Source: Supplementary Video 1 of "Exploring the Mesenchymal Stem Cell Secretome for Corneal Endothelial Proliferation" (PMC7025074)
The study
The authors grow an immortalised human corneal endothelial cell line (B4G12) with medium conditioned for 24 h by bone marrow mesenchymal stem cells (MSC), or with parts of that medium, and test what the secreted material does to the cells.

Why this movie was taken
It is the scratch wound assay for whole conditioned medium. B4G12 cells (75,000 per well, 96-well plate) adhered overnight, were scratched with a WoundMaker tool and washed. Phase contrast, no fluorescent marker, IncuCyte. Four panels, labelled by conditioned medium concentration: control (0%, top left), 10% (top right), 50% (bottom left), 100% (bottom right). The paper does not explain the coloured overlay: blue lines appear to mark the initial scratch edges, and yellow appears to be the analysis mask for the wound area. Images were taken every 2 h; no clock is printed, and one image per movie frame is likely but not stated. Scratch width is stated as 170 µm; the printed scale bars are not readable.

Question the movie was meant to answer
How does the scratched area change over time at each concentration of conditioned medium, compared with the control?

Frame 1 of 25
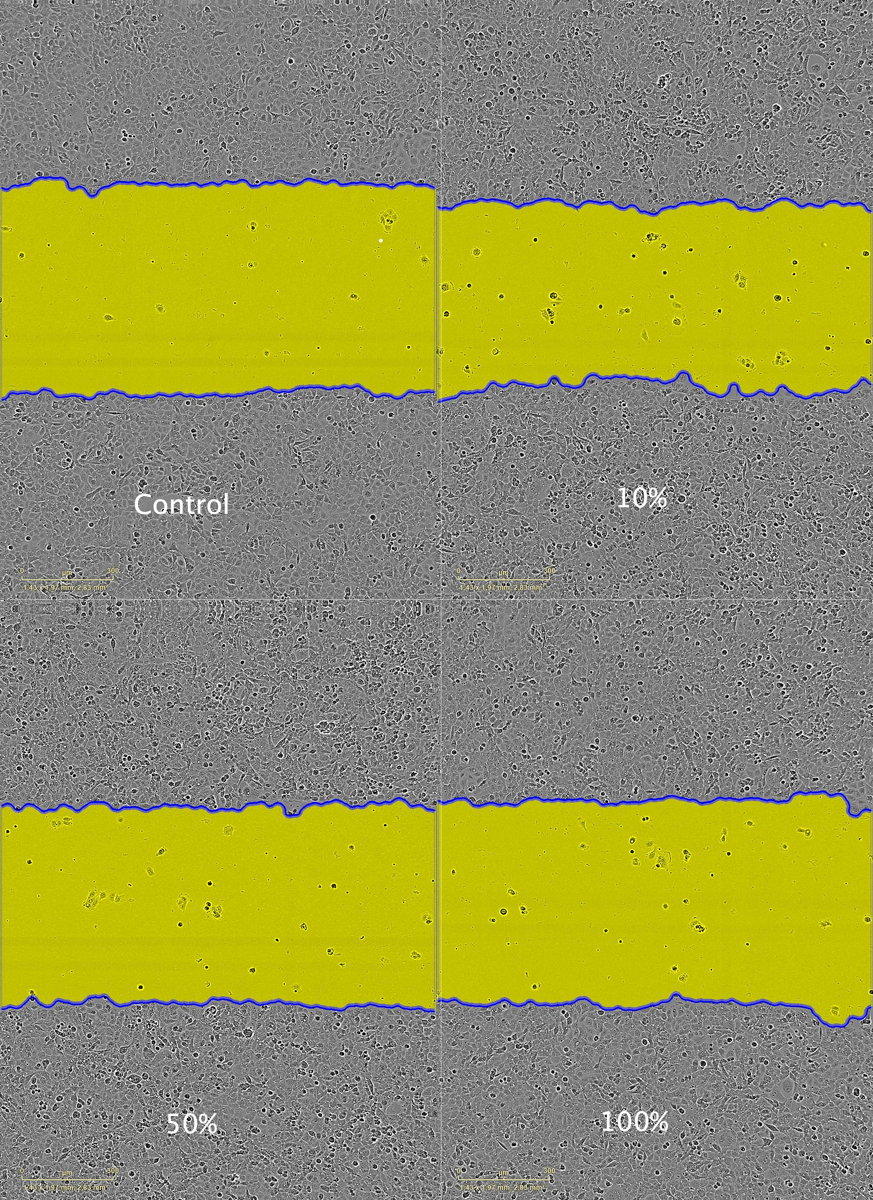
Human corneal endothelial cells normally form a single sheet at the back of the cornea, where they pump ions and keep the stroma clear. In the eye they are largely arrested in G1 (PMC4985649), so gaps are known to close mainly by neighbours enlarging and migrating (PMC4574742). B4G12 cells are immortalised and can divide, so here spreading, crawling and division could all contribute. The experiment asks whether factors secreted by MSCs, probably growth factors and vesicles among them, change how fast the sheet covers a wound.

The sheets have just been cut and have not visibly responded. In all four wells, mostly flattened, polygonal to spindle-shaped cells stop abruptly at both margins, with no broad front extending into the gap. The cleared strip is many cell diameters wide, so closing it will require sustained advance rather than a little stretching at the rim.

The wells do not start equal. The control sheet is flatter, with about half as many rounded cells, probably loosely attached, injured or dividing, as the others, and only about a dozen cells or clumps survive in its gap, against roughly 25 in each of the others. Denser sheets and more survivors could favour closure, so they compete with the medium as explanations. The 10% wound also starts about 13% narrower than the control, so closure should be judged relative to each well's own gap.

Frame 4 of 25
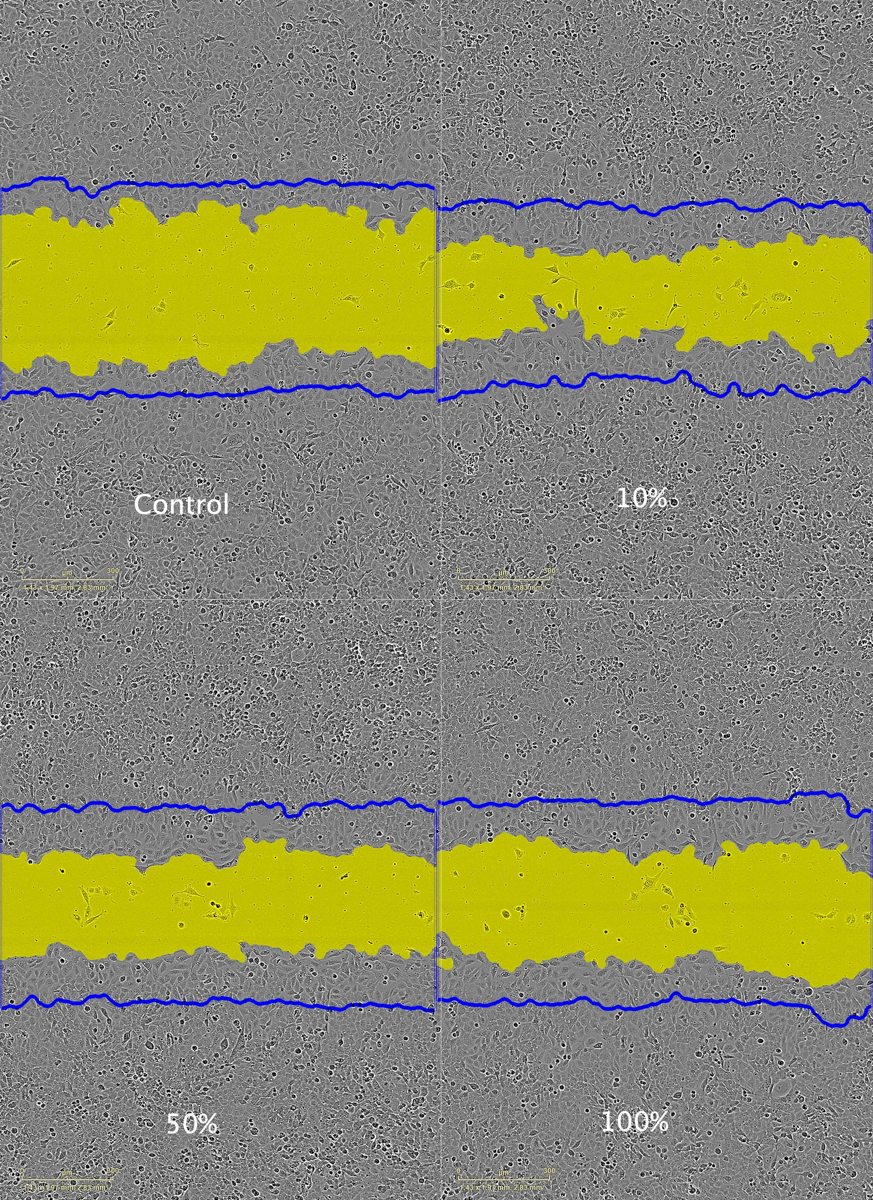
The wounded sheets are now closing from both margins, and faster in conditioned medium. The control gap keeps about 72% of its starting area, while the 10% and 50% gaps keep about half and the 100% gap nearly 60%. More conditioned medium is not faster, so a low dose may already be near saturating, though this is one well each and the control sheet started sparser.

The cells advance mainly as a continuous sheet. In the 50% well, cells in the newly covered band are broader, flatter and less crowded than those behind, which fits edge cells spreading and crawling while staying in contact, probably by Rac-driven lamellipodia. Conditioned wells were already ahead at the first image after the start. If images are 2 h apart, this is about 6 h, too short for division to supply most of the advance, so secreted factors, if responsible, probably act first on motility.

Some stranded cells in the gap have flattened and put out processes, so those survived the scratch. The tongue at the lower 10% margin probably partly reflects such cells joining the front.

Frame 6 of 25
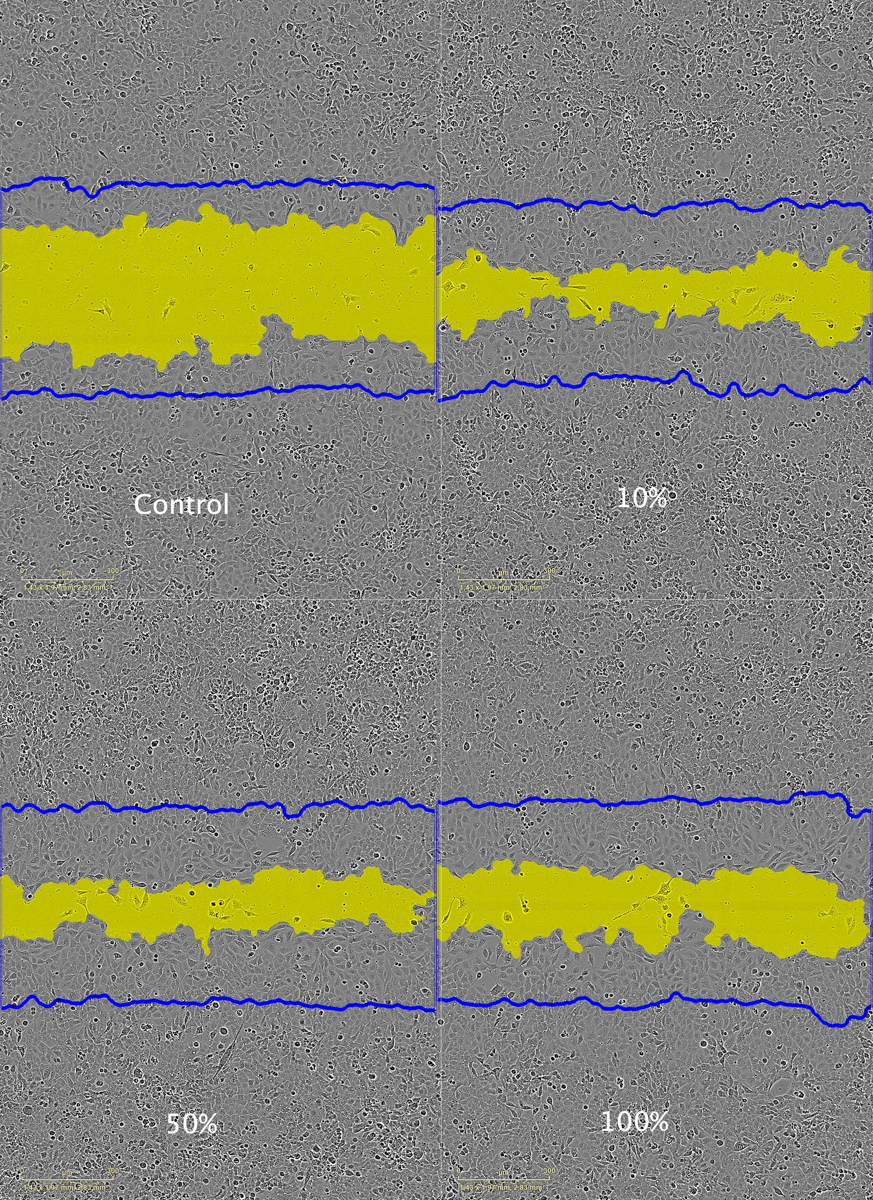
The sheets in conditioned medium keep advancing from both sides, and their lead over the control is widening. About 61% of the control gap remains, against 30% at 10%, 25% at 50% and a third at 100%. If images are 2 h apart, the control gap now narrows by about 19 µm/h, down from about 31 at first. The 10% well has slowed in nearly the same proportion, from about 47 to 30 µm/h, whereas 50% and 100% still narrow by about 40 µm/h. So an early burst followed by slower advance is not peculiar to untreated cells, and the 100% well is now closing faster than 10%. Its small lag could reflect nutrients already used by the MSCs, or simply variation between single wells.

Behind the 100% fronts, the cells cover the new ground as a continuous, flattened layer, which fits neighbours being drawn along through their junctions. Faster motility is the likeliest cause of the lead; any share from division cannot be judged here.

Stranded cells shape the closure locally: at 10% the fronts nearly meet beside such cells, and at 100% the lower front bulges toward a surviving cluster with long processes. The mask still counts that cluster as open wound, so true coverage there is slightly underestimated.

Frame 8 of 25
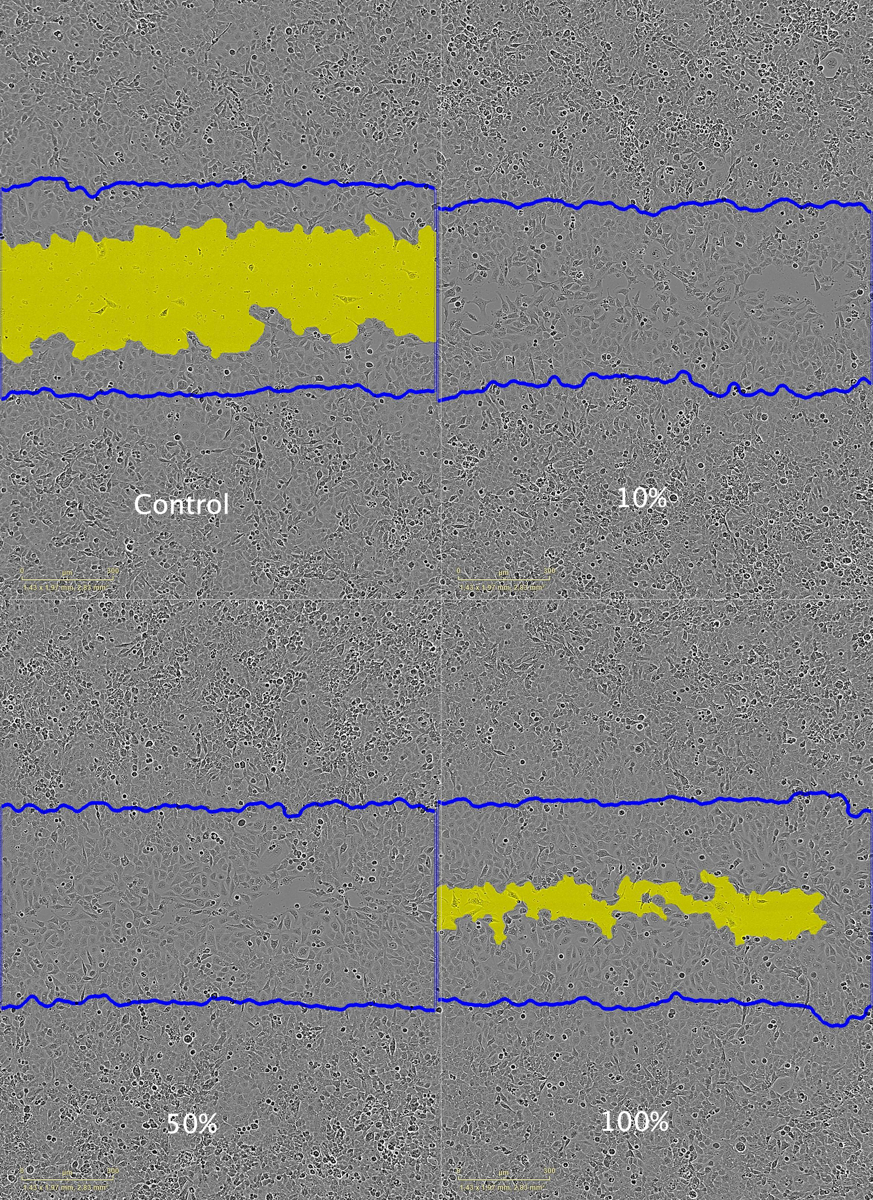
The two sheets in 10% and 50% medium have met across most of the wound, so their closure is changing from two advancing fronts to the filling of separate holes. At 10%, cells bridge the gap in several places, often where elongated stranded cells lay, but smooth, cell-free pockets remain between the bridges, one of them wide. At 50%, a thin layer of spread cells covers most of the midline, with one smaller patch left, so the 10% well has fallen behind it. The mask has vanished in both wells and overstates closure: at 50% it went one image ago, when a broad gap still lay open along much of the midline.

At 100%, the open area has roughly halved to about 15% of its starting size by the mask, and its fronts are also joining through surviving cells. Its lag is therefore probably smaller than the mask suggests. The control creeps on, with just over half its gap open.

The cells on the new ground remain larger and less crowded than those behind, so spreading and migration still explain coverage best. Pairs of small rounded cells scattered over it look like recent divisions, but too few to supply the cover.

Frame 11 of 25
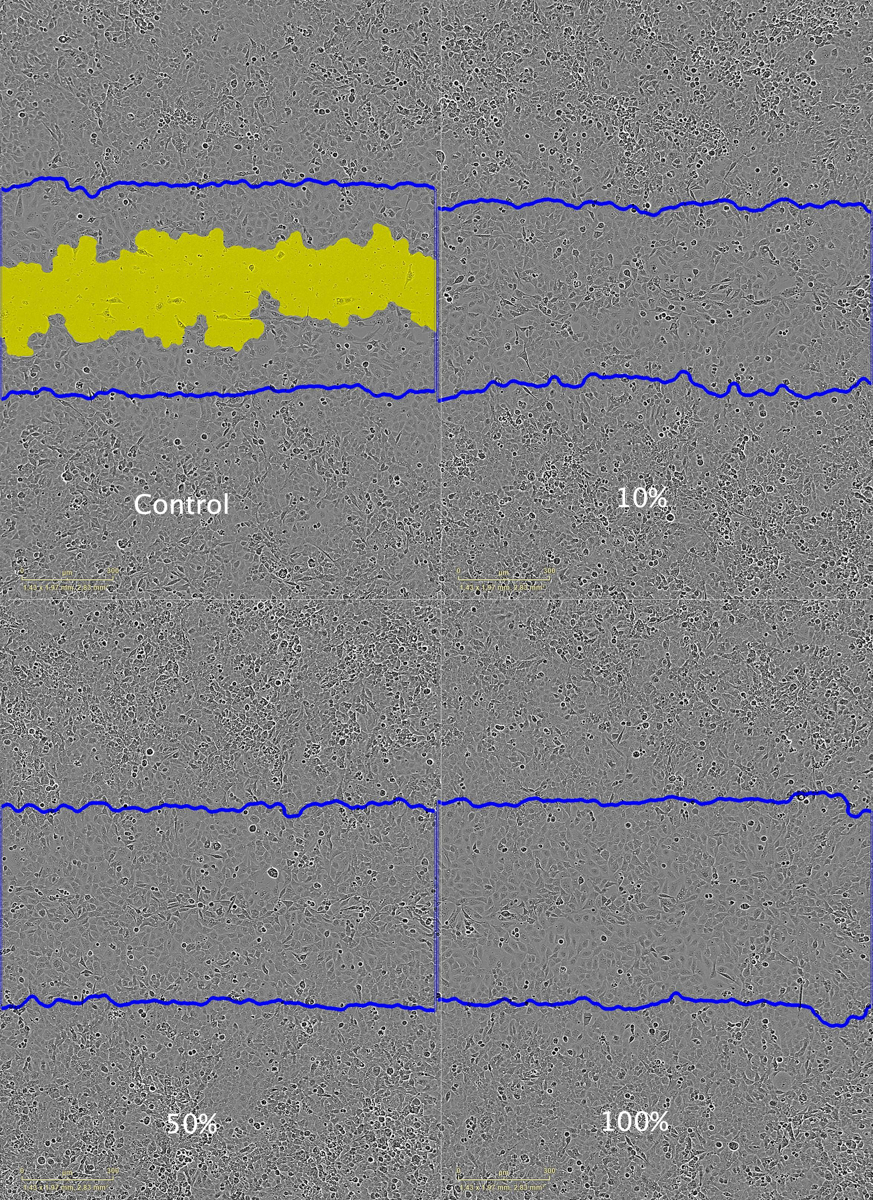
The conditioned-medium sheets are sealing. The last clear pocket at 50% closed by the previous image and those at 100% have now closed, but the 10% well still holds a smooth pocket about one cell across, beside spread and elongated cells. The order of sealing is thus 50%, then 100%, with 10% last although it had the narrowest gap and lost its mask before 100% did. The differences are one or two images between single wells, so they show neither inhibition at 100% nor a dose order.

The new ground is still less crowded than the flanks, with elongated cells gathering near the old midline at 10% and 50%. Scattered pairs of small rounded cells appear on it and are mostly gone an image later, as daughters would be after division. Cells are therefore probably dividing, though single divisions were not traced and spreading explains most of the cover. Cover is also not function: phase contrast cannot show whether tight junctions or pumping have been restored.

The control keeps closing, from just over half its gap to about 41%, along ragged fronts. After the early slowdown its advance is slow but sustained, so secreted factors, if they cause the difference, probably accelerate an existing migration programme rather than switch one on.

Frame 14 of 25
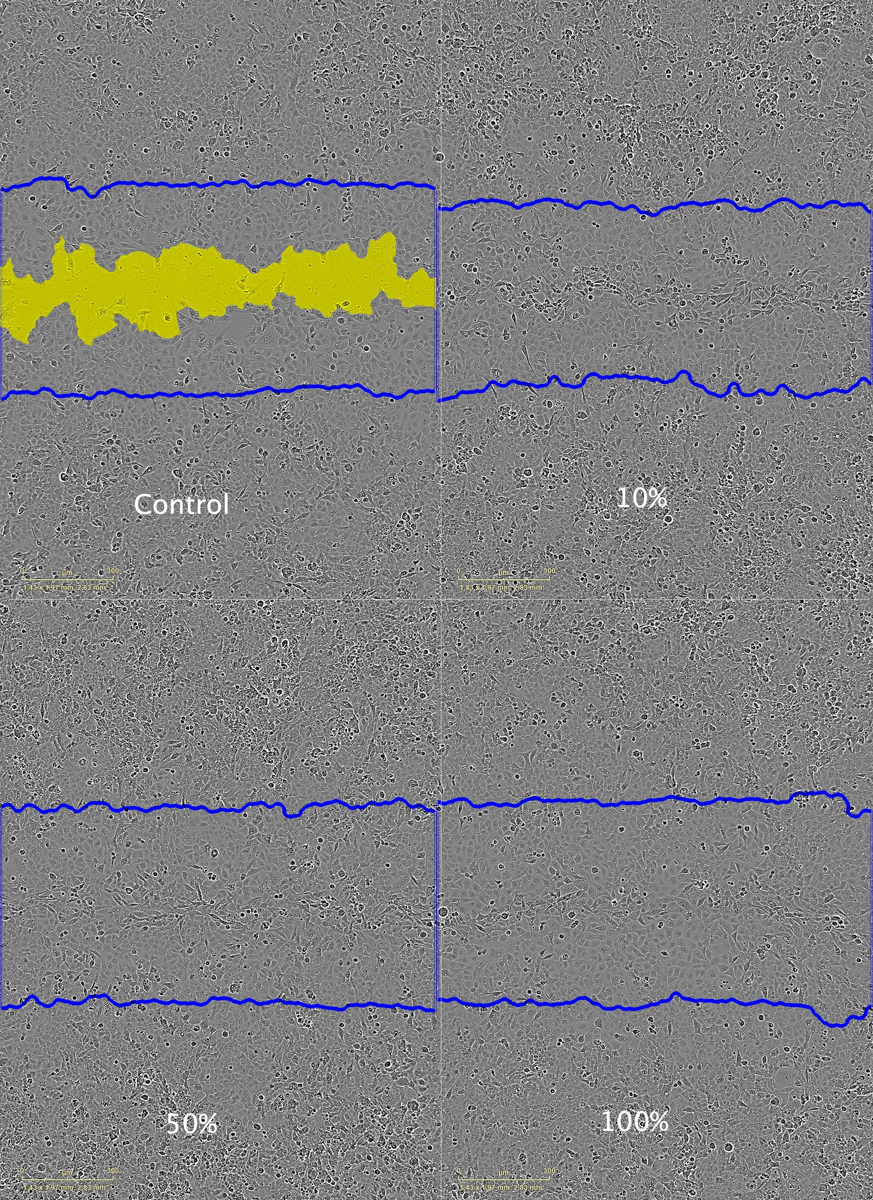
The control sheet is still closing at its slow, steady pace, taking its gap from about 41% to just under 30% of the starting area. This supports the view that unsupplemented cells retain a working migration programme. Their lower front shows one way they gain ground: cells close around a cell-free inlet, and the enclosed pocket then shrinks as its neighbours spread inward. The mask drops the pocket as soon as it is enclosed, slightly overstating coverage. Where the gap is narrowest, stranded cells sit between the fronts but have not yet made a secure bridge; the mask splits there and then rejoins.

The last small pocket at 10% closes at the start of this interval, so all three conditioned-medium sheets are now continuous. Elongated, high-contrast cells stand out along the midline in all three, most densely at 10% and 50%. They probably mark a seam where opposing fronts met and cells crowd or overlap. Transient pairs of rounded cells on the new ground suggest some division too, though single mitoses were not followed. The rest of the new ground remains flatter and less crowded than the flanks, so coverage has not yet evened out cell density.

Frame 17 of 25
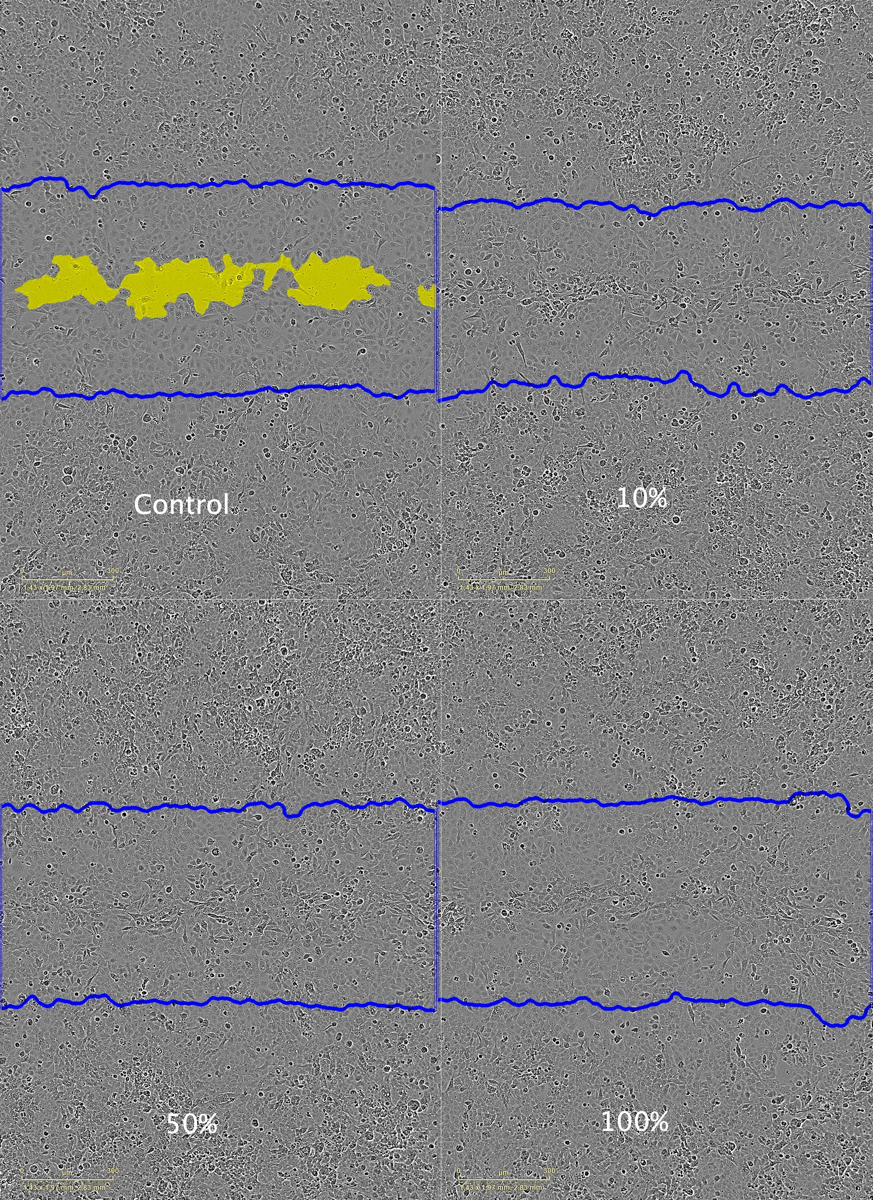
The control sheets are now meeting, so this well is entering the bridging and hole-filling stage that 10% and 50% reached around frame 8. Its open area has fallen from just under 30% to about 15% of the start, lying as irregular patches between places where the fronts have come together. The mask loss steepens from image to image. Part is probably real, since a pocket can close from several sides at once, but part is the analysis dropping small or enclosed gaps. In the narrow neck the mask split and then partly returned, so contact through the stranded cells there looks incomplete or uneven.

Unsupplemented cells therefore use much the same closure sequence, only later, so the wells differ in its pace rather than its form.

The conditioned sheets stay continuous, with the midline seam of elongated cells persisting in all three. Their new ground is still sparser than the flanks, so even density is restored far more slowly than cover.

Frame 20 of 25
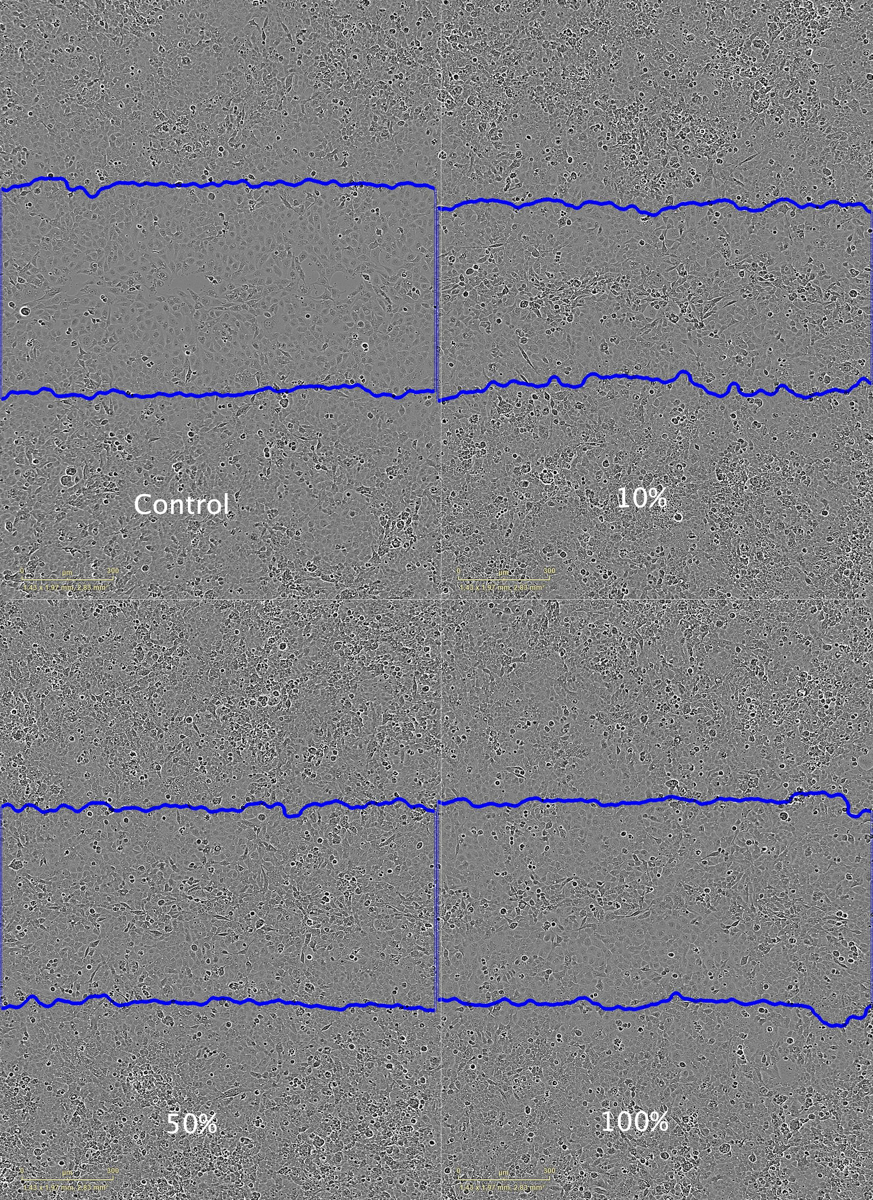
The control sheet is now closing its last holes. Its wide gap is gone, but two small smooth pockets and a thinner sliver remain on the midline, bordered by spread and elongated cells. They have shrunk gradually, the largest to about a quarter of its area in two images, even though the mask disappeared all at once right after the last note, so true closure is later than the mask reports. Their irregular outlines fit neighbours crawling and spreading inward; a contractile actin cable could also help, but phase contrast cannot show one.

The control loses its mask about ten images after 10%, eleven after 50% and nine after 100%. That is more than twice the time, with no clear dose order among the conditioned wells, in line with secreted factors speeding up a shared repair sequence, although the control's sparser start may have added to its delay.

In conditioned medium, the new ground, especially at 10% and 50%, holds more high-contrast, elongated and rounded cells around the midline, while the control's stays flat. Continued inward movement, crowding or division could each explain this, as could the fuller sheets those wells began with.

